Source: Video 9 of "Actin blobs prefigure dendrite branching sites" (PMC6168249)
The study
The authors film F-actin in the dendrites of class IV dendritic arborization neurons, sensory neurons of living Drosophila larvae, and ask how actin behaviour relates to changes in dendrite shape.

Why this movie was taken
It is one of a set following F-actin and dendrite shape together in unperturbed neurons. The larva is early third instar (about 72 h after egg laying), mounted alive under a coverslip. Green is LifeAct, a reporter that binds F-actin, expressed with ppk-GAL4. Magenta is CD4-tdTomato, which labels the dendrite of the same neuron. One field is shown; the first frame shows green only and the last shows green with magenta, so the file may play the green channel first and then the merge (not stated). The printed clock reads 0.00 min in the first frame and 10.20 min in the last; whether this means decimal minutes or minutes and seconds is not stated. Confocal imaging was typically every 20 s, or every 1 s on a spinning disk. A scale bar is drawn without a length.

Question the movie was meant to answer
How do the F-actin signal along the dendrite and the shape of the dendrite change over time, and are the two related in place or timing?

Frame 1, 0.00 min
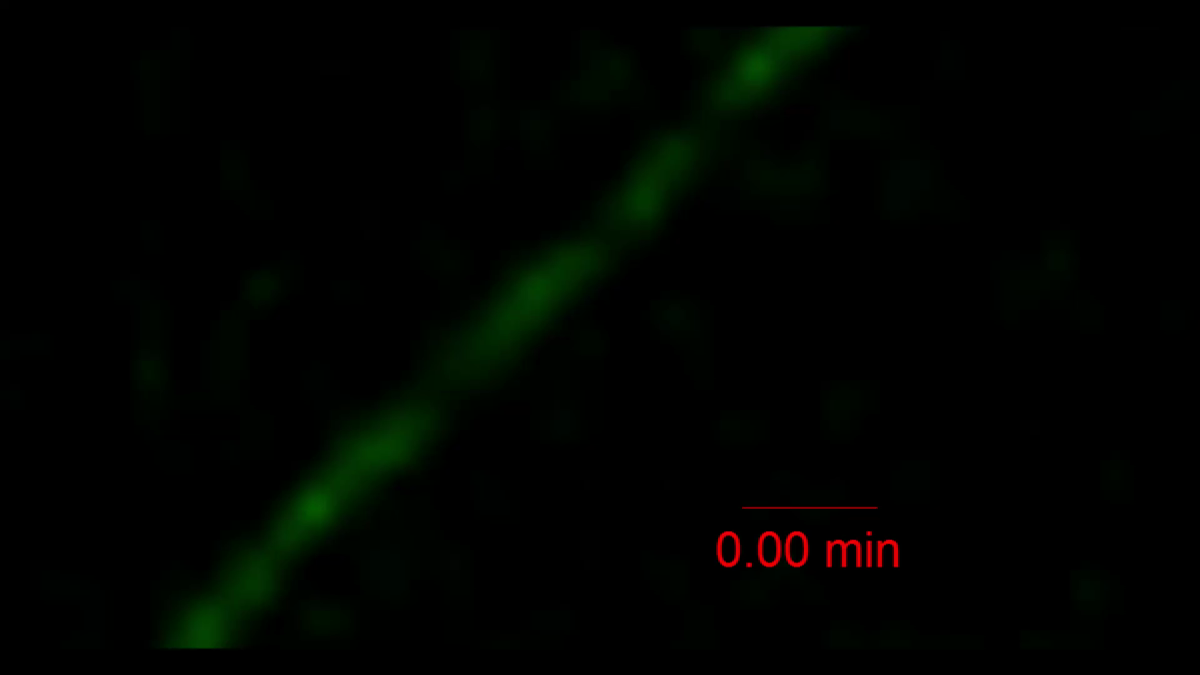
A class IV da neuron, a nociceptor, spreads its dendrites in a nearly flat arbor beneath the larval epidermis, and we are looking at a short stretch of one branch. From other work, the main branches of these cells are stiffened by microtubules, while the fine side branchlets depend more on actin and keep extending and retracting as the larva grows. New branchlets need filaments to be nucleated and elongated so that they push the membrane outward; losing or rearranging filaments can let them withdraw. The experiment asks whether local changes in F-actin coincide with, precede or follow such shape changes.

At the start, F-actin runs along the whole visible shaft but is unevenly distributed: LifeAct is concentrated in several elongated patches separated by dimmer stretches, with small brighter spots within some of them. The patches could be local filament assemblies, though a thicker stretch of dendrite holding more reporter would look similar, and without the CD4-tdTomato membrane signal the two cannot be separated here. No LifeAct-positive side branch leaves the shaft, although a thin, actin-poor one could go undetected. One frame cannot say whether the patches are stable, moving or turning over; any of them may be a site of later outgrowth.

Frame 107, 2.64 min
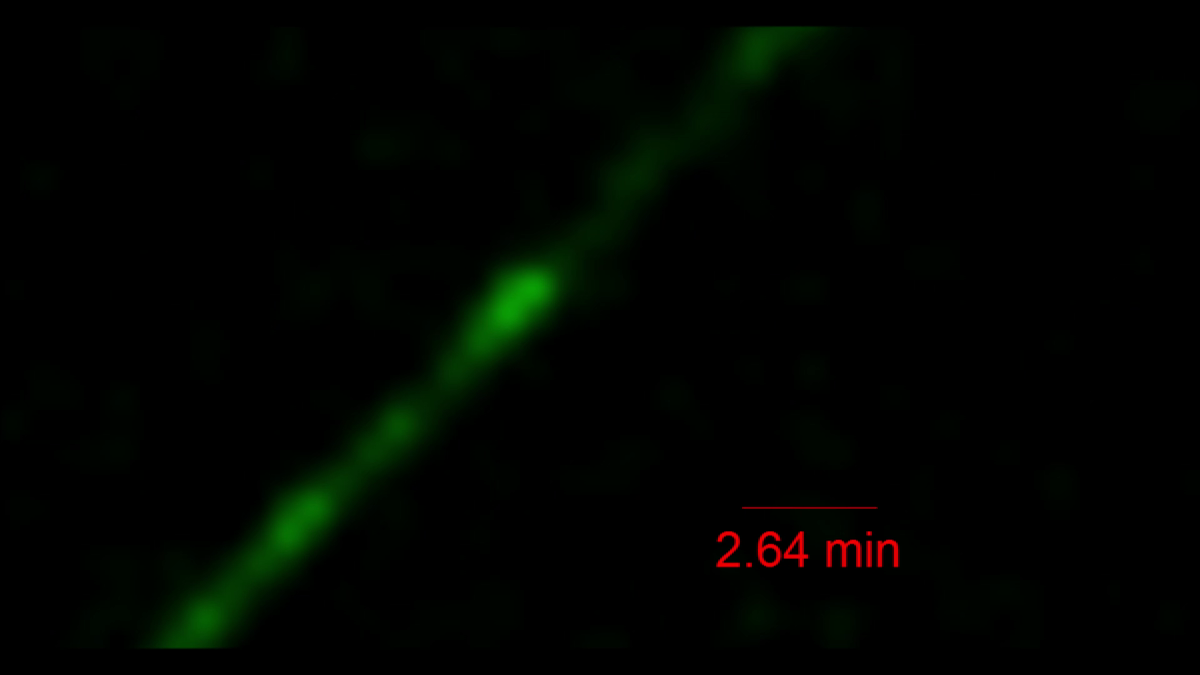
The dendrite is building up F-actin at one site in mid-shaft while other patches rearrange. An elongated, faint patch there shrinks to a weak spot by about 1 min, then brightens clearly by 1.51 min, lengthens along the shaft by 1.89 min and is still strong at 2.64 min. Because it stays at nearly the same place, local nucleation and elongation, or capture of existing filaments, is more likely than a patch passing through. LifeAct alone cannot tell these apart, and local swelling of the dendrite could contribute.

Elsewhere, patches appear, merge and fade from one sampled time to the next, and the stretch just beyond the bright site is dimmer than at the start. This argues against fixed differences in shaft thickness as the main cause of the patchiness, and fits short-lived filament assemblies. No LifeAct-positive protrusion has emerged, so the accumulation is only a candidate site for outgrowth.

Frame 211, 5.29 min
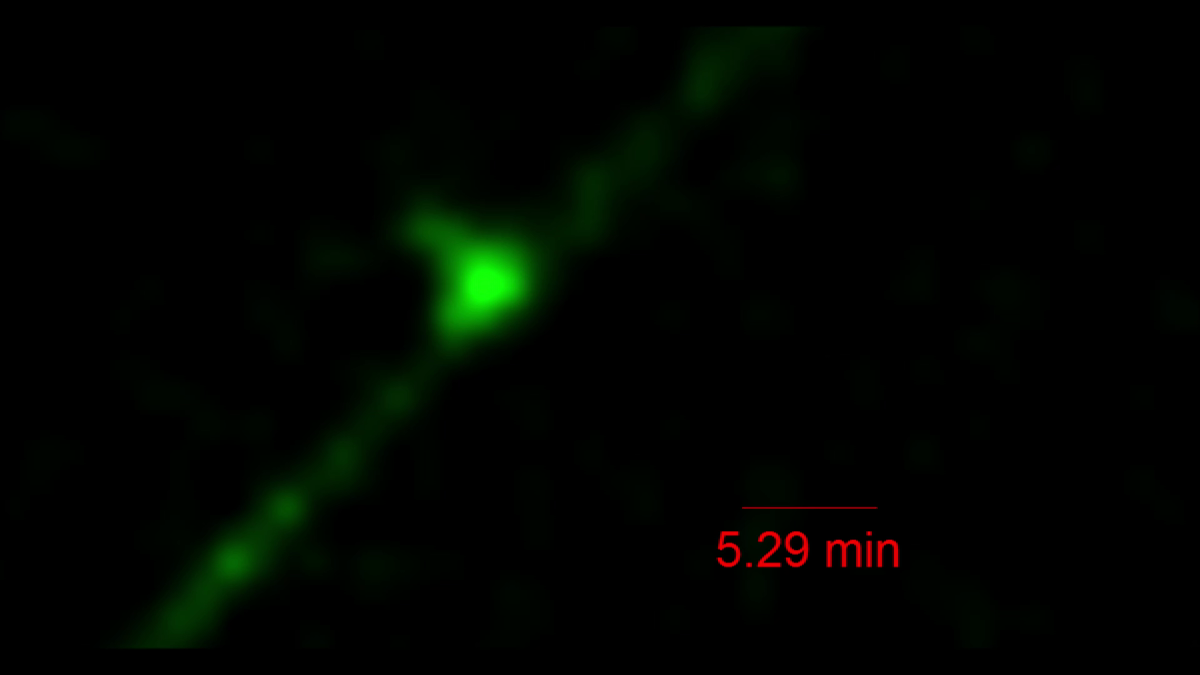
The dendrite now sends out an F-actin-rich side process from the site flagged earlier. The patch stays elongated along the shaft until 3.40 min, contracts into a compact spot by 3.77 min, then brightens and bulges to one side at 4.15 min. By 4.52 min a short process with a brighter tip projects from it. F-actin accumulation at this site therefore preceded visible outgrowth by roughly 2.5 min, although many other patches faded without producing a branch.

Compaction followed by rapid brightening suggests new filament assembly. In other class IV neurons, Arp2/3 gathers at branch sites about a minute before outgrowth (PMC8534399), and Spire, a different kind of nucleator, drives an actin burst just before outgrowth (PMC12516318); LifeAct cannot say which acts here. By 5.29 min the base is brighter and broader, but the process is dimmer and no longer than before, so filament build-up at the base need not mean continued extension. The neighbouring shaft has dimmed, perhaps through redistribution of actin, though focus could contribute. The membrane signal must confirm when the dendrite's outline changed.

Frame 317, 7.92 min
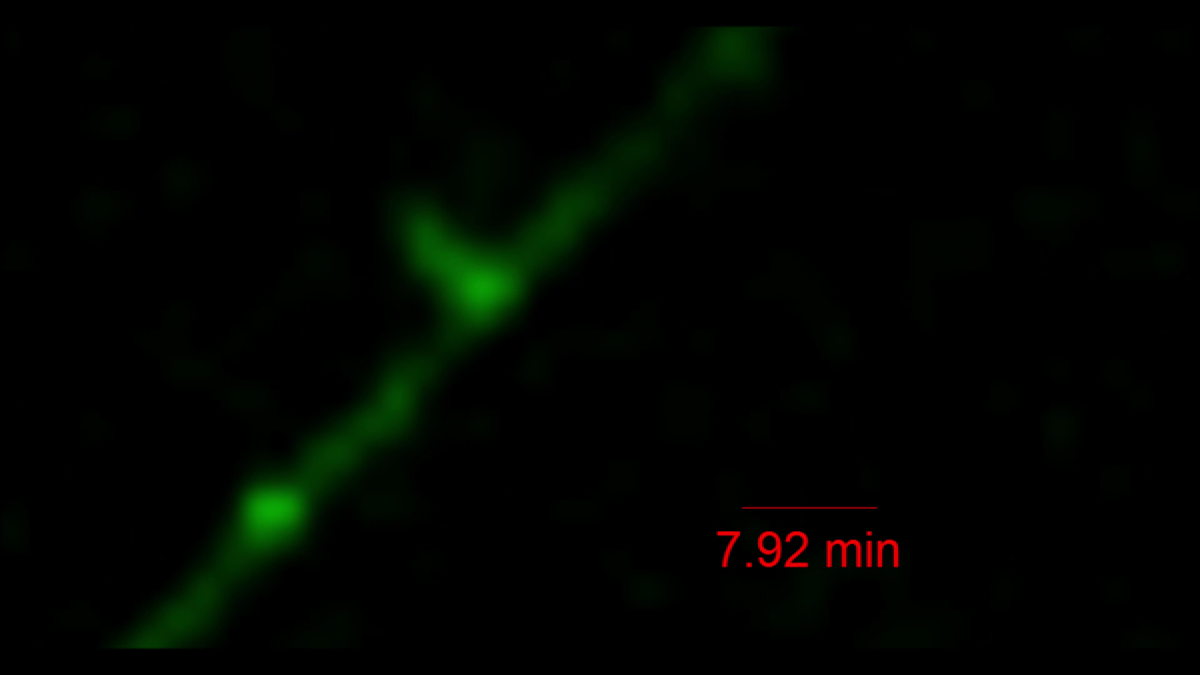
The dendrite takes down much of the F-actin at the branch base but keeps the side process. The base is brightest through 5.66 min, dims by 6.04 min while F-actin extends a short way along the shaft on one side, and is far weaker by 6.79 min. This suggests net filament disassembly or spread into the shaft, after a burst that lasted only a minute or two. The process persists with fluctuating LifeAct and at 7.92 min is only slightly longer, if at all, so a large pool at the base is not needed to maintain it over these minutes. Whether the membrane follows the same outline is still unknown.

The shaft on both sides is brighter than at 5.29 min, so bleaching alone does not explain the earlier dimming; redistribution or changing focus remains possible. Farther along the shaft, F-actin that was spread out at 7.17 min includes a compact, bright spot by 7.92 min. It resembles the patch that preceded the first process, but nothing has yet projected from it.

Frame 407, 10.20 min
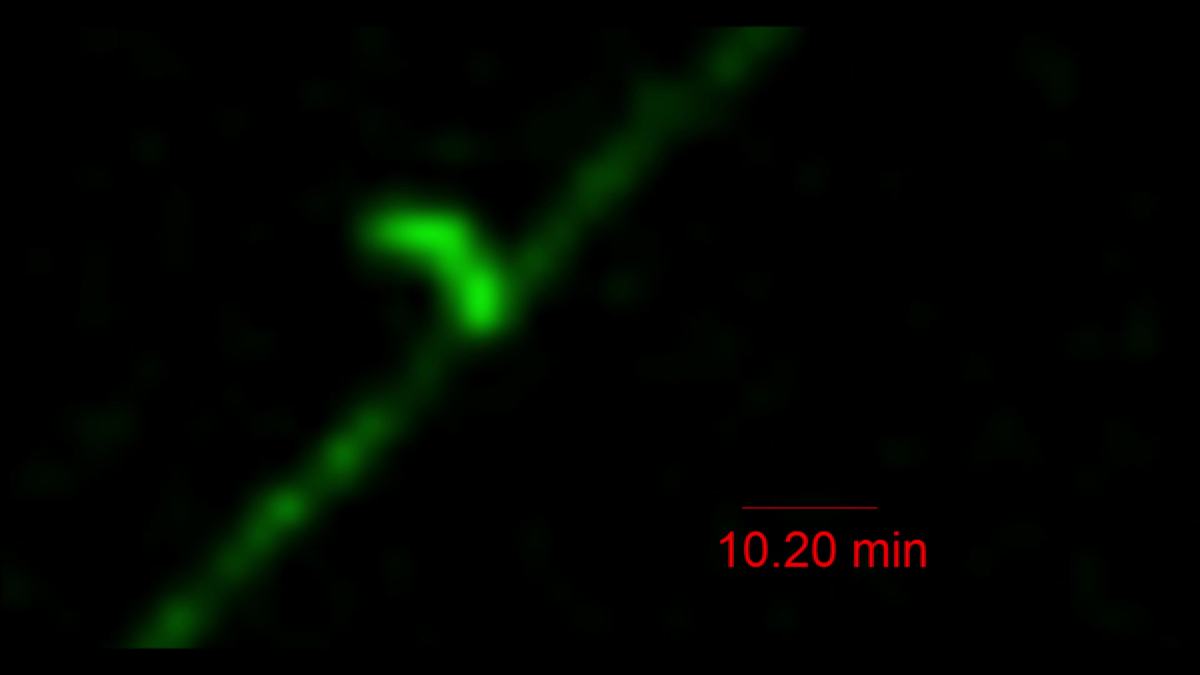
The dendrite builds up F-actin at the branch base a second time and its side process lengthens, fills with F-actin and bends. The base brightens by 8.30 min and stays bright through 9.06 min, when a compact spot also appears at the tip and the process already reaches farther than at 8.30 min. The base then dims by 9.44 min while the tip stays bright. By 9.82 min LifeAct fills the process, and by 10.20 min it is brighter and about a third longer than at 7.92 min, its end turned toward one side along the shaft.

Movement of filaments or monomers from base to process could contribute, but base and process gained F-actin together up to 9.06 min, so fresh assembly is more likely than a simple hand-over. Unlike the burst near 5.3 min, this one went with extension, so base F-actin is not a reliable predictor alone. Whether the membrane advanced with the actin is still unknown.

The compact spot farther along the shaft dispersed by 8.30 min without a visible branch, so compaction alone is not sufficient for outgrowth.

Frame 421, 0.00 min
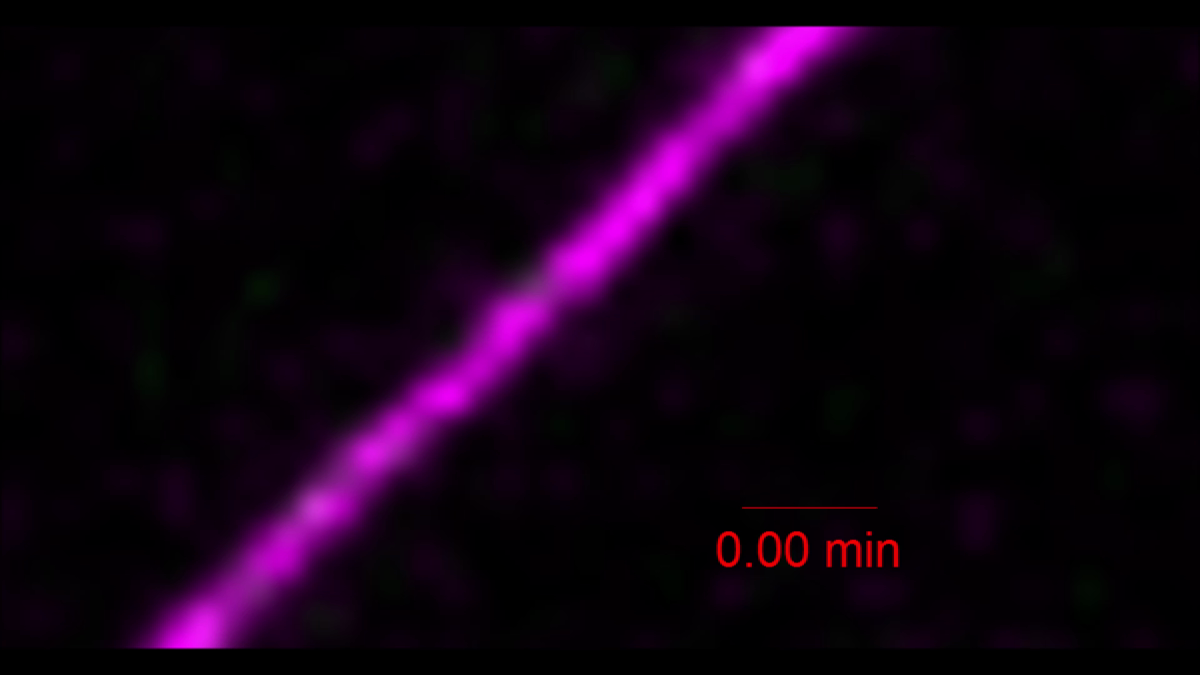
The dendrite is back at the start of the sequence, now with its membrane shown, so the missing side process is not a retraction. At 0.00 min CD4-tdTomato outlines a continuous, unbranched shaft, and no clear membrane-labelled process leaves it where the F-actin-rich one later emerged. This makes it likely that the neuron formed a new branchlet there, rather than F-actin refilling an existing actin-poor one, although a filopodium below detection remains possible.

The membrane label is mildly uneven but shows no swelling of the outline near the future branch site. LifeAct stands out only in a few paler stretches, one of them in mid-shaft close to that site, where the membrane signal is weak. Label brightness in one frame is a poor measure of calibre, but the unswollen outline gives no sign that F-actin enrichment there is just extra dendrite thickness. The strong membrane signal masks much of the LifeAct. The replay can now test whether F-actin build-up precedes the membrane bulge.

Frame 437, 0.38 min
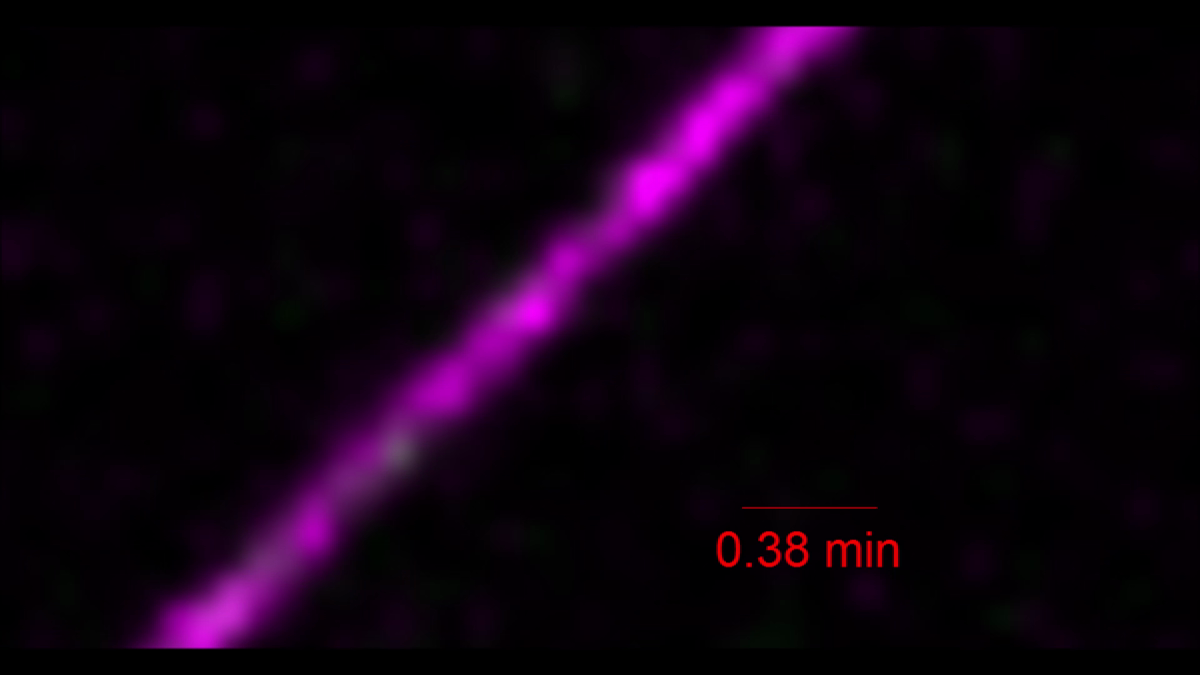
The dendrite rearranges its F-actin within an unbranched shaft over about 23 s, with no change in outline that would mark a new process. A compact LifeAct spot now stands out at one edge of the shaft, away from the mid-shaft patch, where the membrane signal is weak; a paler stretch runs from it along the dendrite. It could be newly assembled filaments or filaments that moved in, but one interval cannot separate these from frame-to-frame flicker. Near mid-shaft, LifeAct remains only faint beside a bright membrane spot, and the membrane does not bulge there.

The CD4-tdTomato bright spots have also changed places while the shaft stays about equally wide. This could be membrane cargo moving inside the dendrite, but noise or focus would look the same, because the spots cannot be followed from one sampled time to the next. The outline is therefore a better guide to shape than local membrane brightness.

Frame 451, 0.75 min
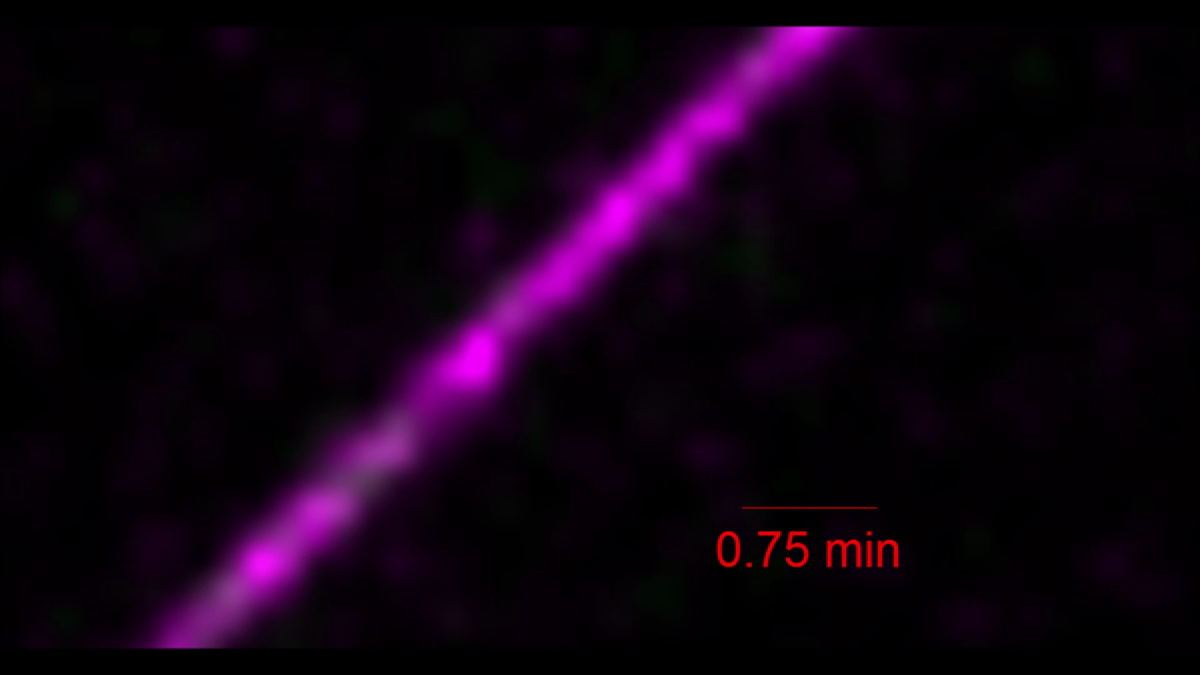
The dendrite keeps redistributing F-actin inside an unbranched shaft, and its membrane outline has not changed. The compact LifeAct spot seen at 0.38 min has given way to a longer, paler stretch at about the same place, so those filaments probably spread along the shaft or partly disassembled while new ones formed beside them. Because the enrichment lasts through both sampled times, it is less likely to be single-frame noise, although its exact shape could still be flicker.

Near mid-shaft, LifeAct remains a small, faint patch, in line with the low point the F-actin signal reached there at about 1 min before its build-up. The membrane shows neither a bulge nor a process at that site, so no shape change is detectable before the actin rises.

The bright CD4-tdTomato spots have again changed position without the shaft widening around them. This fits mobile membrane cargo or noise better than local swellings, but spots cannot be matched across so long an interval.

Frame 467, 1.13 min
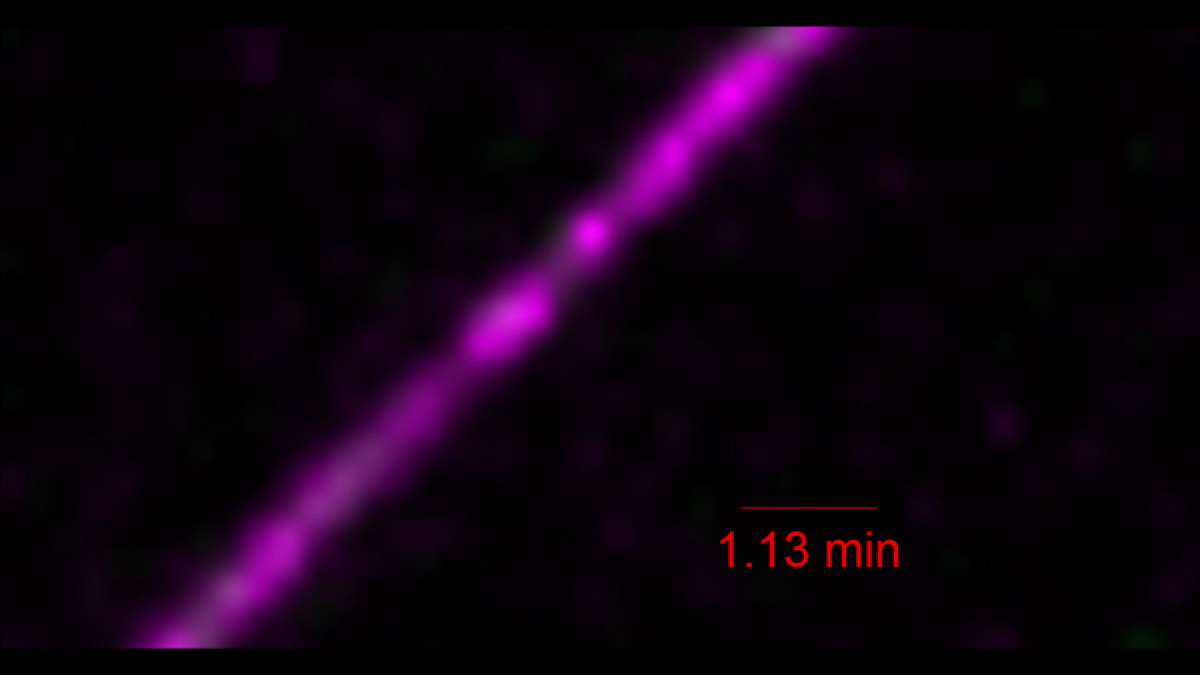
The dendrite may be starting its mid-shaft F-actin build-up, still without a membrane bulge or side process. By 1.13 min, LifeAct overlaps an elongated CD4-tdTomato patch near mid-shaft, giving it a paler centre, and extends faintly into the membrane-poor stretch beside it. This comes just before the clear brightening seen at 1.51 min in the LifeAct sequence, so it could reflect early filament assembly, though the signal is still weak enough to be flicker.

The membrane label has become more beaded there, with a compact spot and the elongated patch separated by a dim gap. Membrane cargo moving or clustering could produce this. The shaft looks narrower across the gap, but dim label makes its edges hard to judge, so true constriction is not established.

Farther along, the F-actin-rich stretch that followed the compact spot of 0.38 min persists but is more diffuse. It has produced no protrusion, so enrichment lasting this long does not by itself change dendrite shape.

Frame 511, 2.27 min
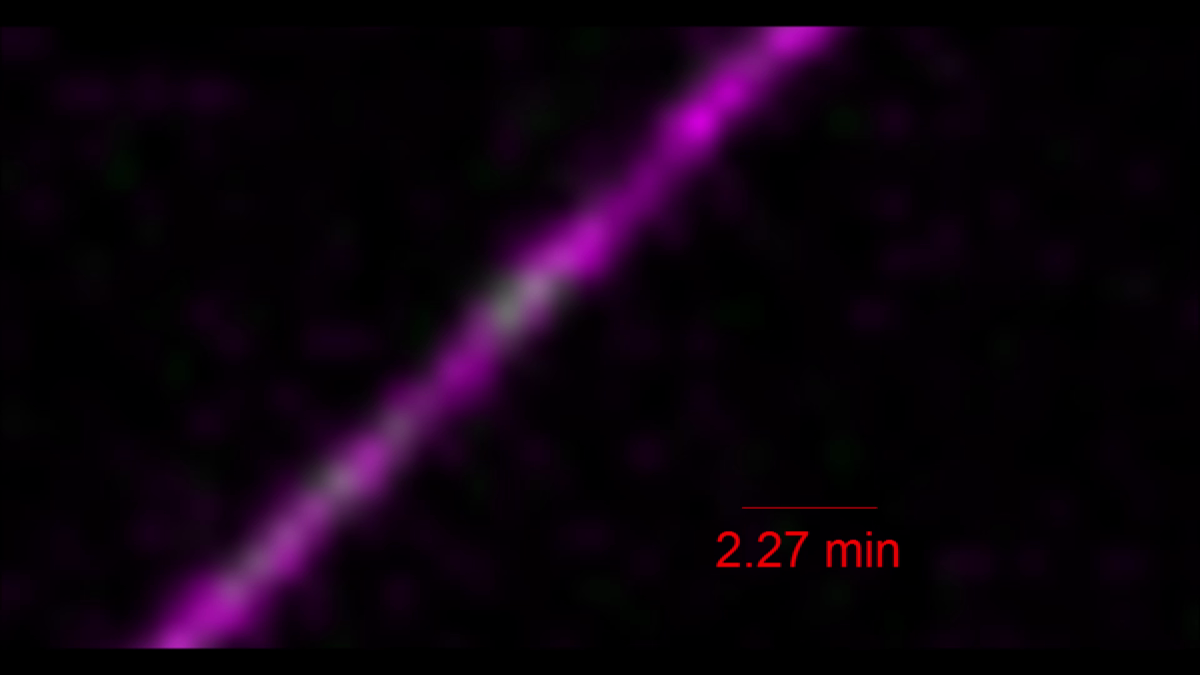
The dendrite builds up F-actin at the future branch site while its membrane remains an unbranched shaft, so here actin enrichment precedes a detectable shape change. LifeAct brightens into a compact spot by 1.51 min, over a CD4-tdTomato spot, then lengthens along the shaft by 1.89 min and persists at 2.27 min in nearly the same place. This makes the faint signal at 1.13 min more likely to have been the start of the build-up, and fits local assembly or capture of filaments.

By 1.89 min, the membrane spot lies beside the F-actin rather than over it, and the shaft is not clearly wider at the patch. Local swelling is therefore an unlikely main cause of the enrichment. F-actin sits toward one edge of the shaft at 1.89 min but is more centred by 2.27 min; this could be cortical assembly or a small offset between channels, and is not yet a bulge.

Farther along, smaller F-actin patches rearrange without any protrusion.

